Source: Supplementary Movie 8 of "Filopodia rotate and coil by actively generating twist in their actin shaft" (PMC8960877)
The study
The authors use confocal microscopy, optical tweezers and physical modelling to study how filopodia, thin actin-rich protrusions of the cell surface, move and change shape, and what the actin inside them does. They compare several cell types, on glass and embedded in collagen.

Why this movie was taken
It belongs to the part on cells in a 3D matrix, where filopodia are surrounded by fibres. A live KPC (KP R172H C) cell is embedded in a 4 mg/ml collagen I gel. Cyan is Lifeact-7 with a green fluorescent tag, which labels F-actin; gray is reflected light from the collagen. The movie legend says KPC cell and EGFP Lifeact-7, while the main text cites this movie beside a figure of a KPflC cell with mEmerald Lifeact-7, so the exact line and tag are unsure. Single panel, 57 frames, stated time span 399 s (about 7 s per frame if evenly spaced); no clock is visible in the first and last frames. Scale bar 10 µm. According to the legend, red arrows mark regions of interest. Whether frames are single planes or projections is not stated.

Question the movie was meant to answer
How do the shape and position of filopodia in a collagen matrix behave over several minutes?

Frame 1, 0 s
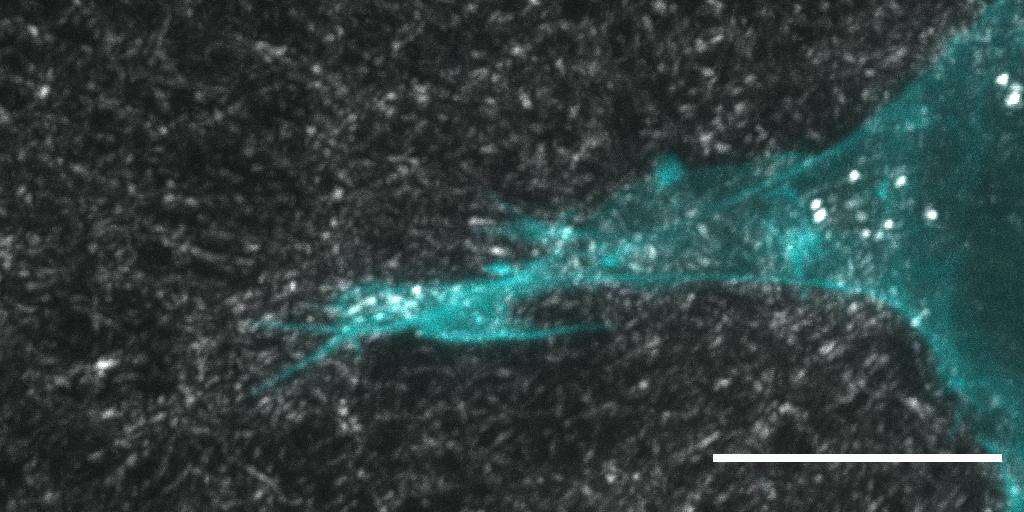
A pancreatic cancer cell has pushed a protrusion roughly 20 µm long out of its body and into collagen I, and from that arm it sends filopodia between the fibres. Each filopodium is normally a membrane tube around parallel actin filaments, cross-linked by proteins such as fascin. Filaments grow at the tip while retrograde flow and myosin draw actin back toward the cell, so length reflects the balance between the two. Integrins can couple this actin to collagen, turning its flow into traction. In other work, filopodial cores also rotate, and twist can make a shaft bend or buckle. The movie will test how far such behaviour persists when fibres crowd the shaft.

At this moment the cell is already polarised and branched. Lifeact is strong in the distal arm and along its lower edge, suggesting dense cortical or bundled F-actin. Two thin processes splay from the tip, short spikes leave the upper flank, and one process several micrometres long curves back toward the cell body. Collagen reflects brightly around and over the distal arm, so fibres there are probably gathered or aligned by traction, though reflection also favours fibres lying in the focal plane. One frame cannot show which processes are growing, retracting or anchored.

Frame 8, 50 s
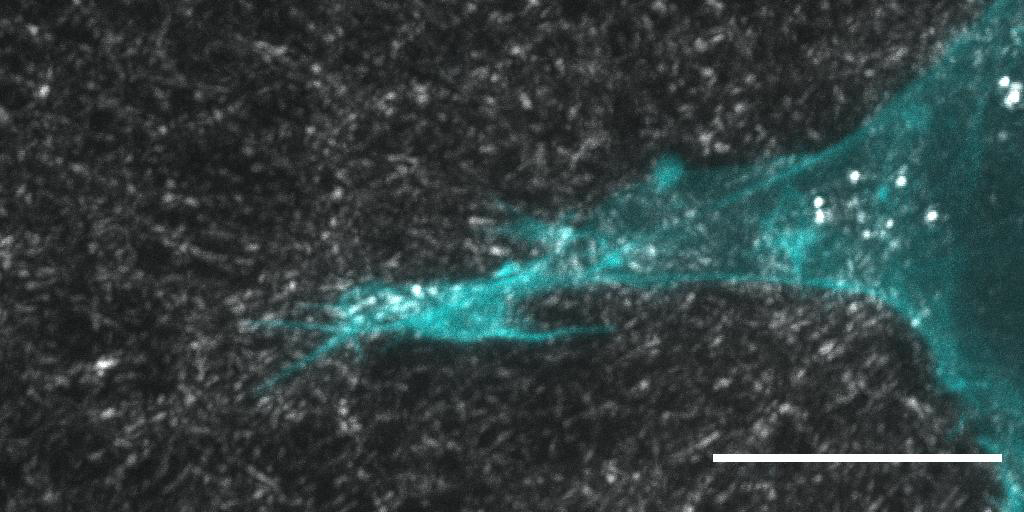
Over these 50 s most filopodia hold their places: the two tip processes keep their angle and the backward-curving one its course, with tips shifting by no more than about 0.2 µm. One exception is a short F-actin spike lying along the upper flank where the arm narrows. Its free end draws back by roughly 0.4 µm after about 21 s, as expected if retrograde flow outpaces assembly there. The surrounding collagen moves by only about 0.02 µm, so any traction is balanced by the gel's resistance or too weak to move fibres yet. Steady length need not mean idle actin. Polymerisation at the tip may match retrograde flow, or the core may be anchored and nearly stalled; Lifeact coating a continuous shaft cannot separate these. Fibres may also brace the shafts against sideways sweeping.

Actin also remodels inside the arm. A small F-actin patch brightens where the arm narrows, and the larger patch at its base becomes more compact, with a clearer strand toward the lower cortex, suggesting local assembly or bundling, though a slight focus shift could contribute. Reflective granules in the cell body, probably vesicles or lipid droplets, jostle locally, so the cytoplasm is mobile while the protrusion's outline holds.

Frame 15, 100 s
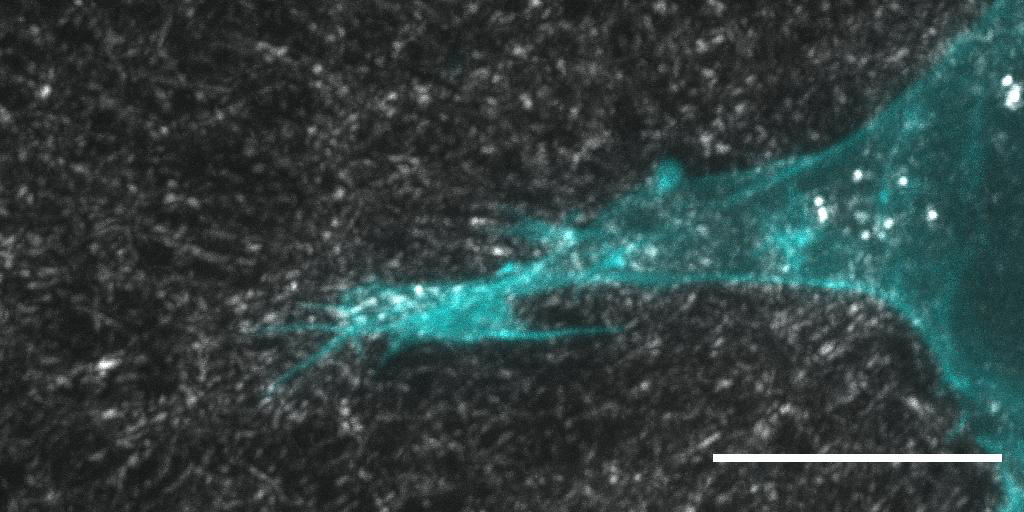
The cell is adding a new protrusion while its established filopodia keep their overall layout. On the lower flank of the distal arm, behind the splayed tip processes, an F-actin spike about 1 µm long emerges, becoming distinct by about 86 s and persisting. Local assembly and bundling would explain it, although an existing process could be tilting into focus. The gel therefore does not prevent short-range actin growth, even beside shafts that barely move.

The other filopodia begin to change length independently. The lower tip process draws back by roughly 0.4 µm, while the backward-curving process extends by about 0.35 µm toward the cell body, with its proximal shaft in place. Retrograde flow probably outpaces tip assembly in the first and lags behind it in the second; a pull on the whole arm would not lengthen a shaft whose base stays put. Surrounding collagen shifts by only about 0.05 µm, so a strong pull on fibres is not evident.

The arm's upper flank near its base also starts to draw inward, by about 0.2 µm. In the cell body, a compact F-actin spot lengthens into a faint strand by 93–100 s, probably through bundling, while nearby granules shift only locally.

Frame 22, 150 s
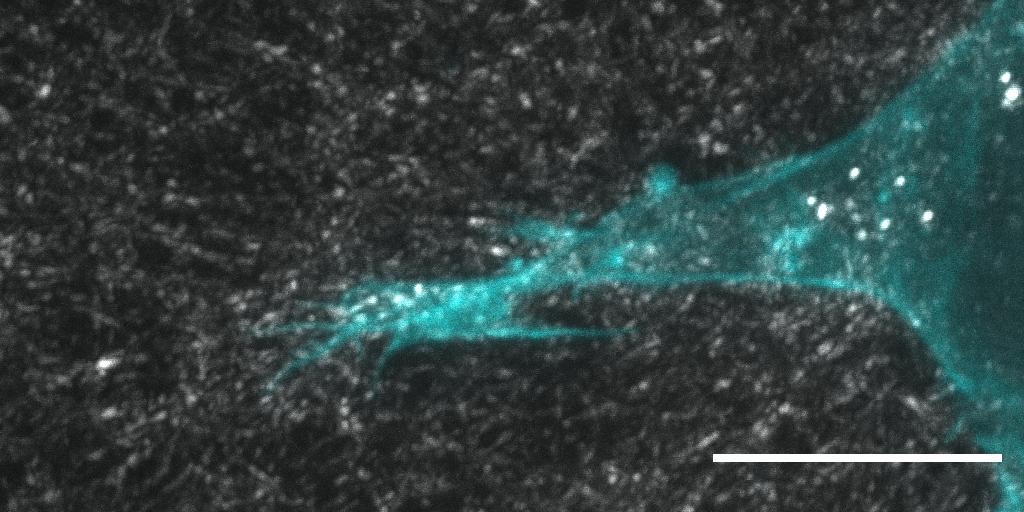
The newest filopodium keeps elongating: the spike on the lower flank of the distal arm grows from about 1 µm to nearly 2 µm, gradually enough that assembly at its tip probably just outpaces retrograde flow. It lengthens as a curve, becoming thin and hooked away from its broader base. Collagen may be steering it through a gap, although bending by internal twist or compression would look similar. Its persistence supports new growth over an old process tilting into focus.

The backward-curving process gains another 0.4 µm toward the cell body, steadily until about 140 s. As it extends, its outer half swings away from the arm, so the shaft that had curved toward the arm is straight by 150 s. The lower tip process keeps its end in place but now bows slightly along its shaft, as a filament bundle might if loaded between a held tip and a moving base. Filopodia of one arm thus behave separately.

The surrounding collagen has moved by less than 0.1 µm. The upper flank near the arm's base draws in by a further 0.2 µm, while the F-actin patch in the arm's base loosens into an arch-like mesh.

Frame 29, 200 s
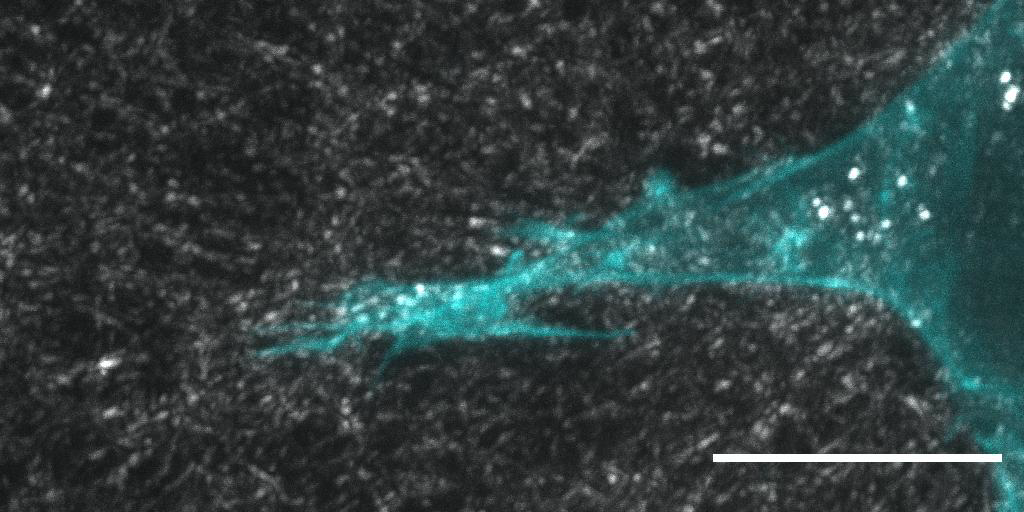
The lower tip filopodium swings sideways through the gel. Between about 157 and 185 s its end travels roughly 1.3 µm toward the other tip process and then settles nearly parallel to it. Because its visible length hardly changes and it passes through intermediate angles, the shaft is pivoting near its base, rather than retracting while another filopodium replaces it.

Torque from actin at the base, or rotation of a bent core, could drive the swing. Stored bending could also relax once a weak tip attachment lets go, which would fit the bow seen earlier. Nearby collagen does not follow this path, so the shaft probably slips past fibres or through pores. My earlier suggestion that fibres brace shafts against sweeping does not hold for this one.

On the upper flank where the arm narrows, the F-actin spike that had lain along the arm shrinks to a stump, and from about 171 s a new point rises outward there toward a bright collagen spot, probably by local assembly. The lower-flank spike is strongest near 171 s, then straightens and shortens by about 0.5 µm, unless it tilted out of focus. The backward-curving process holds its reach but starts to bow away from the arm. The gel beyond the arm's tip has now crept about 0.1 µm toward the cell, a first hint of traction.

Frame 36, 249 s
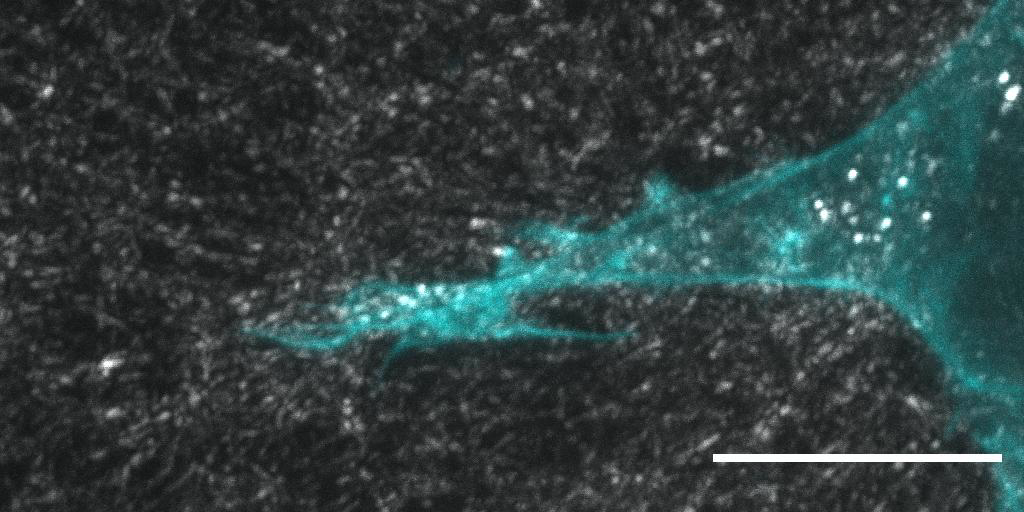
The lower tip filopodium keeps moving, now mainly by bending along its shaft. Its distal half bends toward the neighbouring tip process, mostly between about 214 and 228 s, and its end shifts by nearly 1 µm until the two ends converge. The proximal shaft stays put and forms a bow. This differs from the earlier pivot near the base: compression or twist in the actin core could produce it, as could adhesion of the end to its neighbour or to a fibre. Where the processes overlap, I cannot exclude partial retraction of one. A short spike beside its base, present since the start, is lost by about 228 s, through retraction or merging.

On the upper flank, the rising F-actin point meets the bright collagen spot by about 228 s and broadens behind it into a stub. The spot does not move separately from its neighbours, so this looks like contact, possibly adhesion, without a measurable local pull. The rounded knob nearer the cell body loses Lifeact and becomes spiky, while the flank beside it is now about 0.7 µm further in than at the start. The lower-flank spike dims and its end fluctuates.

Collagen beyond the arm's tip has advanced about 0.17 µm toward the cell since the start, consistent with slowly building traction.

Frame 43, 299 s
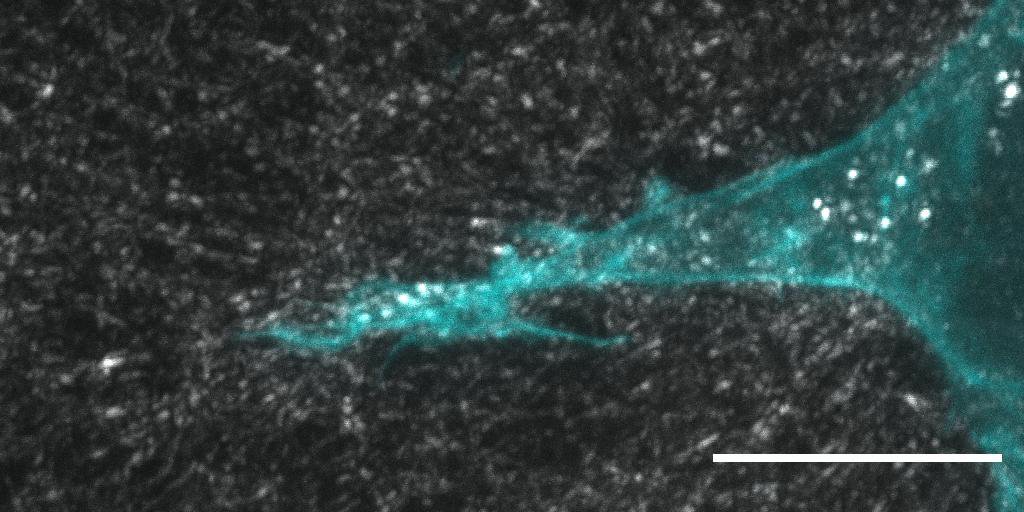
The backward-curving filopodium bends further along its shaft. The outer half, which has been swinging away from the arm since about 150 s, dips another 0.2 µm, and by 299 s the last micrometre turns back up as a small hook. Its proximal shaft tilts slightly the other way, and its reach shortens by roughly 0.2 µm from about 264 s. A shaft that bows more strongly as its reach falls suggests compression, perhaps with the tip lodged against or attached to collagen; twist in the actin core could produce a similar bend. A sideways push by a fibre is less likely, since nearby collagen shows no matching sideways shift.

The two tip filopodia stay converged, with the lower one still bowed, so that contact or bend is stable for now. The lower-flank spike dims and draws back by about 0.5 µm, again unless its faint end left focus.

The upper-flank stub keeps its contact with the bright collagen spot while F-actin fills in at its base, as expected if an engaged process recruits more actin, though Lifeact cannot show adhesion. The F-actin patch in the arm's base spreads, with its peak Lifeact falling only about 5%, probably through loosening of its mesh.

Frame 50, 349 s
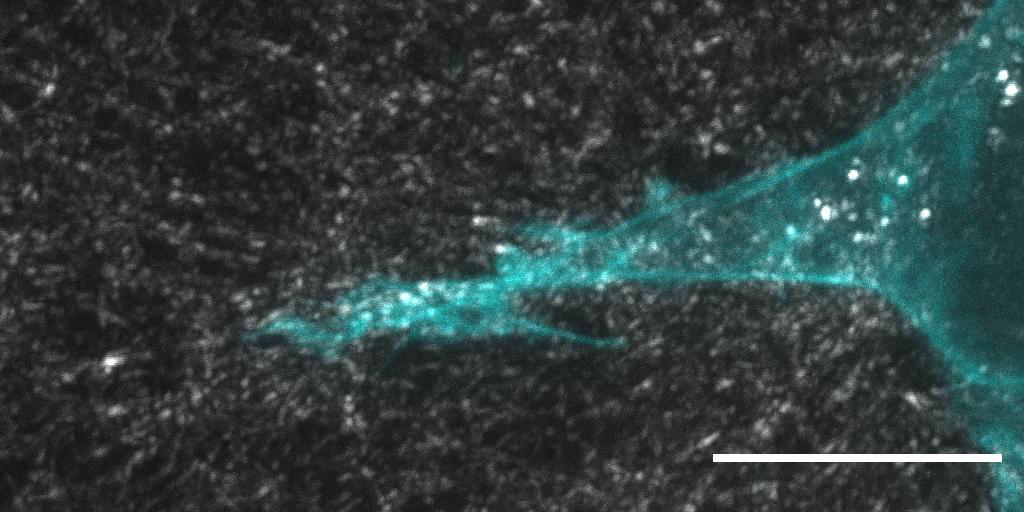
The lower tip filopodium bends more sharply while its far end stays almost in place. Its smooth bow becomes a kink by about 328–349 s, mainly because the outer shaft arches roughly 0.3 µm toward the neighbouring tip process while the middle stays low. At the bend a fainter lower strand separates from the brighter upper one. A core compressed or twisted between a held tip and its base would buckle this way, with new or splayed actin perhaps widening the bend, although the two overlapping processes could also blur together.

The backward-curving filopodium keeps its bend: the shaft still bows away from the arm by about 0.2 µm, the terminal hook flattens only slightly, and the end withdraws by roughly 0.1 µm. A bend that lasts this long suggests a standing load or a path held by collagen, rather than a brief fluctuation.

The lower-flank spike fades further but is still traceable. Meanwhile collagen beyond the arm's tip has crept about 0.25 µm toward the cell since the start, whereas gel beside the cell body has moved far less. The gel alongside the arm is therefore slowly compressed lengthwise, most simply by traction. This smooth creep does not share the direction or the sudden timing of the filopodial bends, so it probably does not cause them.

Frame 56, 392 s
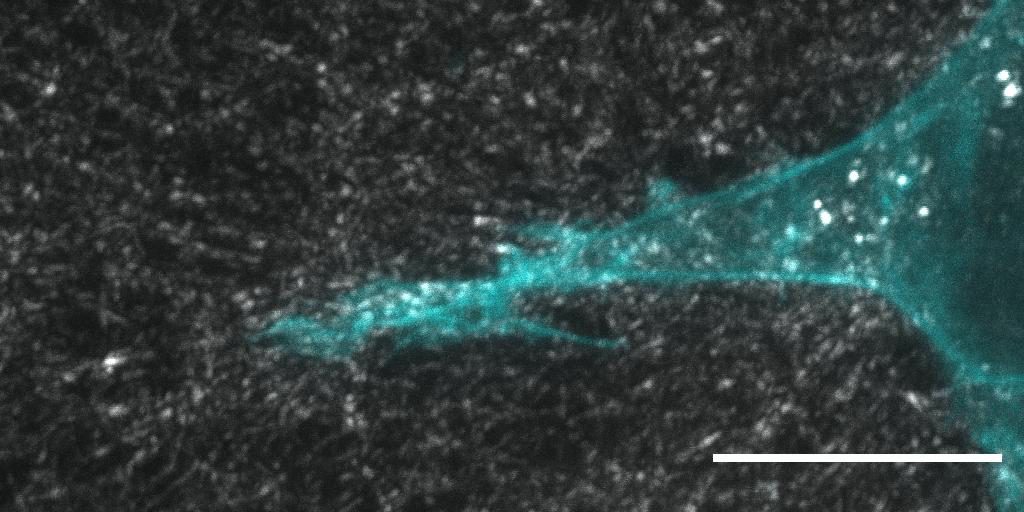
The lower tip filopodium turns from a kinked shaft into a broad Lifeact-positive wedge. Between roughly 356 and 385 s F-actin fills the space beneath its arched outer half, whose lower margin spreads by about 0.5 µm, while the bright upper strand keeps its arch. The kink is therefore filled in rather than straightened. Actin spreading from the base, splaying of the bundle or lateral contact between the two shafts could do this; a focus shift might contribute. The end draws back by about 0.3 µm while nearby collagen moves far less, so it is not firmly fixed to the gel.

The lower-flank spike fades back toward the arm and is no longer distinct by 392 s. Retrograde flow outpacing tip assembly would withdraw it, although it may instead have tilted out of focus. The backward-curving process keeps its bend and nearly the same reach.

Over the whole movie, the filopodia pivot, bend and change length by up to about 1.3 µm, while collagen beyond the tip creeps about 0.3 µm toward the cell and the gel beside the arm shortens by about 1%. The gel thus yields slightly to traction and does not freeze filopodial shape, but Lifeact alone cannot show whether core twist drives the bending.

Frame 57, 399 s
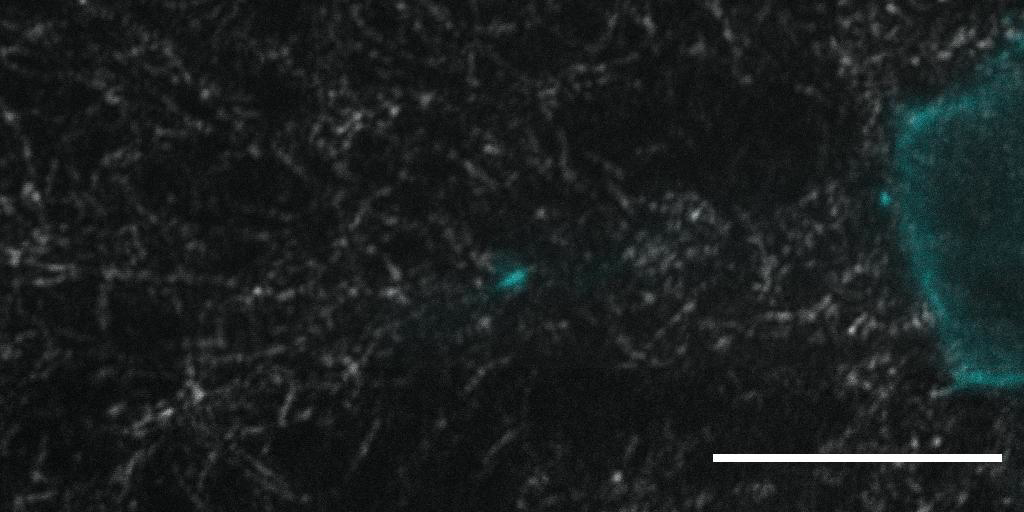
The cell has almost certainly not lost its arm: this last frame samples a different depth, or a thinner slice, of the same cell and gel. Withdrawing some 20 µm of protrusion within 7 s would far outrun the sub-micrometre changes seen so far, and the collagen pattern changes everywhere at once, even far from the cell, so filopodial traction is an unlikely cause. A faint Lifeact haze also remains along the arm's former course, as expected if its actin lies just out of focus. Background signal halves and single fibres become clear, so the earlier frames probably combine several planes and this one is a single plane. Another collagen recording in this study ends with a similarly dim, only partly scanned frame, which suggests acquisition stopped before the last stack was complete.

What this level does show is the cell's depth. The body keeps a continuous F-actin-rich cortex, while a compact Lifeact-positive spot, about 1 µm long, sits where the arm narrowed, at the root of the upper-flank stub. It is probably part of that stub, or a ridge beside it, rising out of the arm and cut obliquely. A smaller spot beside the body could be another process. Some filopodia may therefore extend in depth, so tilt could foreshorten them. This frame cannot be used to judge growth or retraction.

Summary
A pancreatic cancer cell keeps an F-actin-rich arm about 20 µm long in collagen while remodelling its filopodia. Filopodial length normally reflects tip assembly against retrograde flow, while adhesion and forces in the actin core shape the shaft. At 0–50 s most filopodia hold their places. A lower-flank spike is distinct by 86 s, nears 2 µm by 150 s, then fades and is no longer distinct by 392 s. The lower tip filopodium pivots at 157–185 s, bends to meet its neighbour at 214–228 s, kinks at 328–349 s and becomes a broad F-actin wedge by 385 s. The backward-curving one extends by about 0.75 µm at 50–140 s, straightens by 150 s, then bows the other way until 299 s and stays bent. On the upper flank where the arm narrows, a new F-actin point meets a bright collagen spot by 228 s and thickens into a stub.

The arm's upper flank draws inward by about 0.7 µm by 249 s. Collagen beyond the tip creeps about 0.3 µm toward the cell by 392 s. The 399 s frame is probably a single plane from an unfinished stack.

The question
Partly answered. In collagen, these filopodia stay mobile over minutes: they swing, bend and probably lengthen or shorten, while the arm stays extended. Comparing 100 and 249 s shows the largest change, the lower tip filopodium swinging to meet its neighbour. The 0, 150 and 299 s frames show the backward-curving filopodium reversing its curvature, and 299–349 s shows the outer tip shaft arching into a kink. Displacements are mostly 0.2–1.3 µm. Bending also occurs in a second KPC cell in collagen from this study, and HEK293T filopodia shown without collagen sweep by micrometres. Because the cell type differs, this does not isolate the gel's effect. One cell, uncertain depth and Lifeact alone leave three-dimensional paths, tilt and the role of twist unresolved. I exclude 399 s.

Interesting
First, the gel is slowly pulled in. Collagen beyond the tip moves almost as a block, displacement falls steeply alongside the arm, and the gel shortens by about 1% lengthwise, much more than across. Uniform drift would not do this, so traction by the arm or body is likely. I am confident of the deformation, less so of its source. Detaching the arm by laser, or inhibiting myosin II, should let the gel recoil.

Second, the upper flank near the arm's base retracts until an internal F-actin strand seems to become its edge, while a rounded knob there dims and turns spiky. The strand may act as a contractile cable that sets where the membrane stops. I am fairly confident of the retraction, since nearby collagen moves only about 0.1 µm with it, less so of the cause. Myosin II imaging, cutting the strand and a membrane label would test it.

Third, the upper-flank stub keeps contact with one bright collagen spot from about 228 to 392 s while F-actin builds at its base. In other work on filopodia of other cells, adhesion depends on myosin IIA at the base pulling through the actin core (PMC6689027), so this contact may be maturing. The spot moves no more than its neighbours, so a local pull is not shown. Paxillin or talin imaging and blocking integrin β1 would help.

